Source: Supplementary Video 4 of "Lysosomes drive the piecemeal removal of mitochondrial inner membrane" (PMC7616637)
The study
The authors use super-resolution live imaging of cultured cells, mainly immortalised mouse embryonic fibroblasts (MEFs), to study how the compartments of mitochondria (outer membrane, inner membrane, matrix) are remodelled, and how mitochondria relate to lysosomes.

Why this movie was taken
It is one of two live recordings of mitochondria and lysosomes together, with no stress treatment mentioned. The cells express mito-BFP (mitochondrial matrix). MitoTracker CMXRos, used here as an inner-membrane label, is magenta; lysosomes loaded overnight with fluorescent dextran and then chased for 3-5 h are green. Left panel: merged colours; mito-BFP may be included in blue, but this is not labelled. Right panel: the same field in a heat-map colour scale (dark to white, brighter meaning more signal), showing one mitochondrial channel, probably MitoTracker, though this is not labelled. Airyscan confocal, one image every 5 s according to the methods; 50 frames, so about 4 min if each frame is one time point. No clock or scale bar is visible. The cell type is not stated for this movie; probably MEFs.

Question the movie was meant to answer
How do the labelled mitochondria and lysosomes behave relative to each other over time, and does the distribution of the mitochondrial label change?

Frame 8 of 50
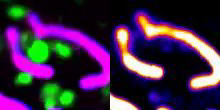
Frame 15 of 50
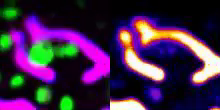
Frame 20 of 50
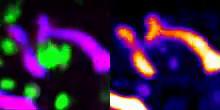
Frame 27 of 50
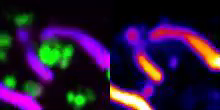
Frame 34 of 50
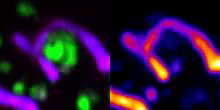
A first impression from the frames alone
A lysosome-associated CMXRos spot without mito-BFP excess gains label during mitochondrial tip contact. Seen: at frame 12 dextran and CMXRos overlap where the lysosome touches the tip, and the lysosome leaves with a stronger spot. During the second approach (about frames 22-27) the spot brightens again while the mitochondria and the dextran dim. It shows no clear mito-BFP excess. Inference: a lysosome may be taking up inner membrane piecemeal without matrix, instead of engulfing a whole mitochondrion. Captured free dye, merging spots or acid-sensitive BFP loss remain possible, and a faint spot was present before contact.

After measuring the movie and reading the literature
Lysosome gains mitochondrial dye without matrix marker
In one movie, one small lysosome that touches mitochondria brightens about threefold in an inner-membrane dye without a visible matrix marker, which fits a process the source paper already reports, although the timing to contact is not proven.

What is not shown comes first. The label gain is not proven to occur during tip contact. It averages 4.7 units per frame in nine tip-bridged frames and 1.1 in the rest, but circular shifts give p 0.12 (0.33 with the thick neighbour included), increments do not follow bridge strength, and one slope fits better than steps. The spot already existed at frame 1 and may have merged with a fainter one in frames 5-7.

What is seen, in one spot of one movie: a CMXRos spot on a small dextran-positive lysosome brightens about threefold, from 31 in frames 1-6 to 85 in frames 26-35, then holds. Left-panel red agrees. The spot keeps its label when the bridge weakens in frames 15-19, so tip blur is not the main cause. Mitochondria and dextran dim meanwhile, so bleaching cannot make the rise. Late in the movie the spot has a blue excess of 1, against 74 in mitochondrial pixels of equal CMXRos; at the first contact no matched pixels existed, so loss of BFP by acid is not excluded.

The gain is selective: dextran puncta away from mitochondria keep medians below 10, and a large lysosome abutting mitochondria stays at 1-13. Contact alone is therefore not enough. An automatic count found no gain in 14 track fragments, but it missed the target as well. Video 3, the only other movie with these labels, repeats the sequence weakly: signal appears after tip contact, then falls as the lysosome leaves.

The best explanation (inference, about 55%) is transfer of inner-membrane material, the VDIM pathway. Dye shed by mitochondria into a lysosome that already held membrane is the main rival (about 25%). The movie has no encoded inner-membrane protein, outer-membrane marker or volume, so mechanism is untested here.

The source paper makes this its main claim and cites this movie for it. Fig. 3h plots rising mitotracker with flat mito-BFP for Video 3. ED Fig. 6d shows this movie with another lysosome arrowed; ours is visible, unmarked and dark in the BFP row. Fig. 6 and ED Fig. 10 add ESCRT data. PMC10472865 earlier described repeated contacts with apparent transfer, using an outer-membrane reporter. What is left, loading of one lysosome in instalments, is only a suggestion.

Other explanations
1. Released CMXRos dye collecting in a lysosome that already holds membrane (about 25%). For: mitochondria lose dye while this spot and the paper's arrowed spot (about 20 to 48, plateau by frames 19-25) both rise; one smooth slope fits. Against: most puncta stay dim; a lower-right spot shows no steady rise (26-36, frames 25-49; identity not tracked).
2. Merging of CMXRos-positive vesicles (about 12%). For: possible merge in frames 5-7. Against: it explains about 14 units, not 36 to 85, and no comparable spot is seen to join later.
3. Focus or z-motion (about 5%). For: single plane. Against: plateau for 20 frames while dextran in the same object falls.
4. Tip blur, bleed-through or display scaling (about 3%). For: tip is saturated early. Against: signal kept after separation, and dextran falls while CMXRos rises.
5. Matrix delivered with its BFP lost in acid (a variant of the best explanation, not given a share): not excluded, because BFP was not testable in frames 10-14.

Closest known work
PMC7616637 (opened; source, nearest): same movie, labels and interpretation; what differs is the lysosome marked. PMC10472865 (opened in passages): acidic red-only dots make repeated transient contacts with mitochondria and show apparent rapid transfer of material; it uses an outer-membrane tandem reporter and makes no inner-membrane-only claim. PMC11893173 (opened in passages): SNX10 loss increases lysosomal turnover of COX-IV and an inner-membrane reporter but not of a matrix reporter; by autophagy-linked endosomes, not filmed as contact uptake. PMC13085890 (abstract only): VDIMs in bladder cancer. Left as new: only an unproven suggestion that one lysosome is loaded more than once.

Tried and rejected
Contact-timed gain: not shown (rho 0.12 and 0.09, p 0.50 and 0.62; circular shift p 0.12 and 0.33). Two-step growth: fits worse than a line. Automatic tracking of all lysosomes: 0 of 14 fragments gained, but it missed the target too, so it cannot serve as a clean negative. General lysosomal dye loading as the whole cause: medians stay below 10. Misregistration: 0 px. Full enclosure in the lysosome: dextran centroid lies about 1 px left of CMXRos and dextran fades, so inside versus attached is unresolved. Video 3 has only about 11 image changes in 134 file frames and was sampled accordingly.

